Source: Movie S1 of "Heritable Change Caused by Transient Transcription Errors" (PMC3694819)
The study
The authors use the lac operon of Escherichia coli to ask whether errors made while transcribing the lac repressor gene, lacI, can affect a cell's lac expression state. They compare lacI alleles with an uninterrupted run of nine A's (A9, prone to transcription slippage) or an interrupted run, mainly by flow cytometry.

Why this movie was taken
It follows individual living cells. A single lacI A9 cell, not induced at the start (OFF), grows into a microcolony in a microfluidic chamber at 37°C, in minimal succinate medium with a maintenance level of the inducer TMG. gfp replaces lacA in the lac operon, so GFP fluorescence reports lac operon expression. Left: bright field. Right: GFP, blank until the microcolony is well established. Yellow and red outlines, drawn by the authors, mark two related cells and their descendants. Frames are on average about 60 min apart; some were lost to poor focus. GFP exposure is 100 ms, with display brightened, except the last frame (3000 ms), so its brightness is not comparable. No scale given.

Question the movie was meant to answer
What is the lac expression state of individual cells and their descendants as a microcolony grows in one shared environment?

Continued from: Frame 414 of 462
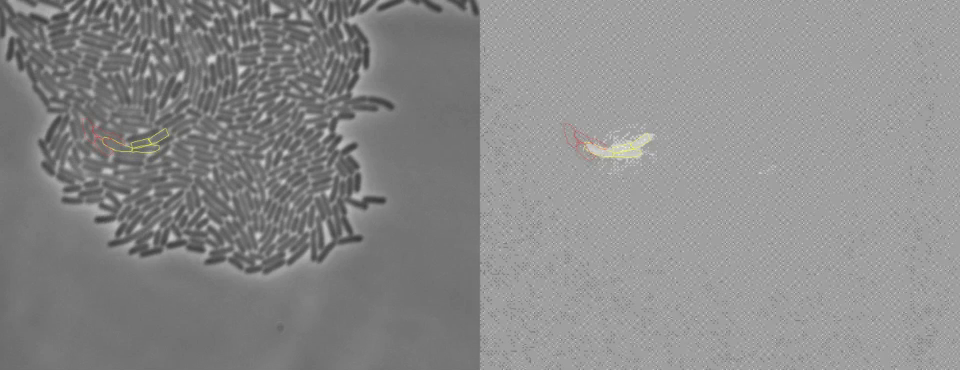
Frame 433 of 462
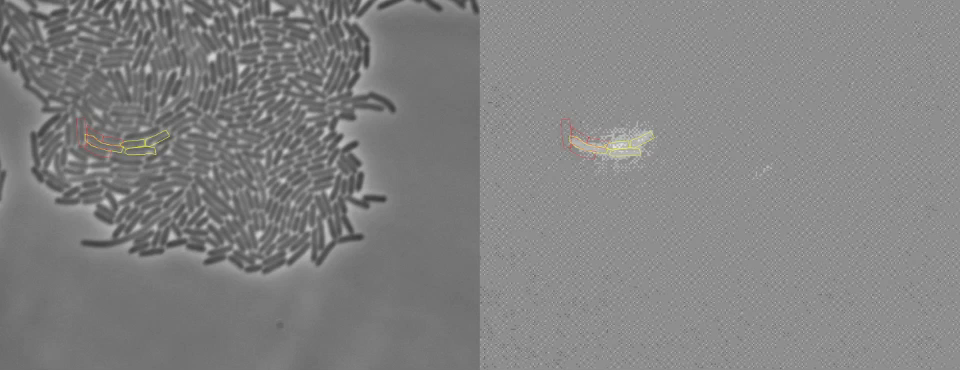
Both branches keep their lac states through further growth, and an unrelated cell deeper in the colony is probably switching ON. The four ON cells all lengthen, by very roughly 15 to 30%, without dividing and keep GFP as the panel dims. Since the family first filled with GFP it has grown about threefold in total length, yet its signal relative to the background has not fallen. Dilution alone would have left about a third, so GFP is probably still being made, as LacY-driven TMG import holding LacI off the operators predicts.

One OFF cousin divides, making four. The longest ON cell now lies wedged between cousins. The upright cousin is clearly dark; those flanking the ON cell sit in its glare, so weak induction there cannot be excluded, but none fills with GFP.

The faint spot persists at a new time point and now looks more like a short rod, despite the dimmer panel, so noise is less likely. If it is a cell, its distance from the ON group suggests a separate lapse in repression. A slipped lacI transcript could cause it, as could ordinary expression noise.

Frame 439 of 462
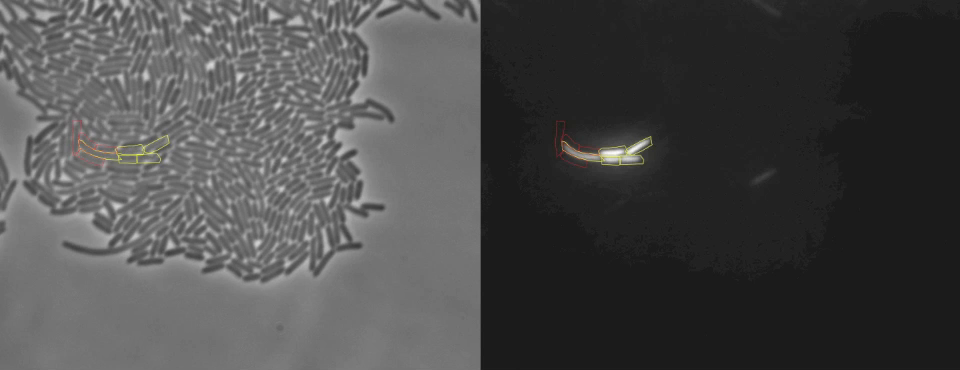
The colony now shows three lac conditions side by side: a strongly ON family, two isolated dim cells, and a dark majority. This is probably the 3000 ms exposure, so I compare cells only within this frame. The faint spot seen earlier is a real rod with weak GFP, and a similar faint rod lies at the colony's upper edge. Both are far from the ON family, which fits separate lapses in repression, whether from slipped lacI transcripts or ordinary noise. Their intermediate GFP suggests early induction, though a lapse that failed to lock on is possible.

One ON cell appears to have divided, making five. The long bent cell is dimmer than its relatives, so expression varies within the inherited ON state. The upright OFF cousin has lengthened and stays dark even at this sensitivity. Its neighbours show no clear filling beyond ON-cell glare, which favours continued repression by LacI.

The colony's uniform faint glow is probably autofluorescence, perhaps with basal lac leak.

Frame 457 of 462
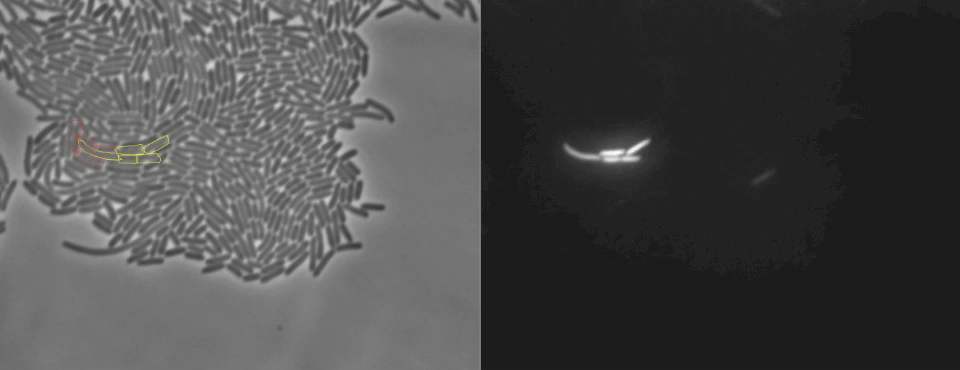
The lac states do not change: every cell keeps its length and contacts, so this is the same recorded time point held again, and persistent GFP adds no new evidence that the ON state is stable.

With the outlines gone from the GFP panel, the boundary of the ON family is easier to read. GFP fills five rods, and a gap in the signal between the two lower, end-to-end cells supports the fifth having arisen by division. The cousins flanking the long bent cell do not fill, which strengthens the reading that LacI still represses them despite contact and nearly the same TMG. The bent cell remains dimmer, perhaps from lower expression or more dilution as it elongated.

The two isolated dim rods persist, probably from separate lapses in repression. The movie thus shows heritable, lineage-specific lac states in one environment, but cannot say whether lacI slippage caused them; that needs comparison with the interrupted run.

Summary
The lac operon here is a switch with memory. LacI represses it; when repression lapses, LacY imports TMG, TMG inactivates LacI, and expression can sustain itself. Each recorded time point is held for about twelve movie frames, so I give frame numbers, not hours.

About two cells (frame 1) grew into a crowded, mostly single-layered microcolony of several hundred. No cell was visibly ON when GFP was first displayed (frame 264). The tracked cell divided by frame 313, and both daughters were dark. The outer sister divided by frame 326. The inner sister divided by frame 339, when faint GFP was already detectable in her daughters, and both were filled one time point later (by 352). Her descendants numbered three ON cells by 376, four by 401 and five by 439. The outer sister's descendants, three by 389 and four by 433, stayed dark beside them. A separate GFP patch at the boundary of the view (frames 326 to 339) was soon lost from sight. The long final exposure (439, 457) also showed two isolated, dimmer cells. Brightness changes across the whole panel before then were not changes in expression.

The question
Cells in one shared environment occupy different lac states, and relatives tend to share a state. Most cells stay OFF, one family is strongly ON, and its touching cousins remain OFF while dividing. Frames 352 to 457 show this clearly, with the final exposure strongest because the upright OFF cousin stays dark even at high sensitivity.

Inheritance is answered in good part, though over few divisions. GFP passes to all visible descendants of the switched cell. From frame 352 to 433 the family grew about threefold in length, yet its signal relative to the panel background did not fall, so passive inheritance of GFP alone is unlikely; the rescaled display limits precision. The movie does not show why the cell switched: a slipped lacI transcript, ordinary expression noise and a mutation all remain possible.

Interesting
First, both daughters of the inner sister lit up together, with faint GFP at the first time point after their division. The lapse probably began in their still-dark mother, with LacY, mRNA or immature GFP shared at division. I am fairly sure; frequent imaging with labelled LacY and a faster-maturing reporter would test it.

Second, two distant rods show weak GFP. The one deeper in the colony began as a few faint grains around frame 389 and strengthened through 401, 414 and 433, which looks more like slow induction than a fading pulse. In the final exposure it is about 15% as bright as the brightest ON cells, above the colony's glow. With the boundary patch, this suggests several separate lapses. I am confident that the two rods are GFP-positive cells, but not of their fate. Following them at constant exposure, in A9 and interrupted-run strains, would show how often lapses start and how often they lock on.

Third, one ON cell grew much longer and dimmer than its relatives. Delayed division or lower lac expression is possible, but a similarly long rod at the lower colony margin is dark, so elongation need not come from induction. The shape is clear and the cause very uncertain; comparing cell length, division timing and GFP across many ON and OFF lineages would test it.

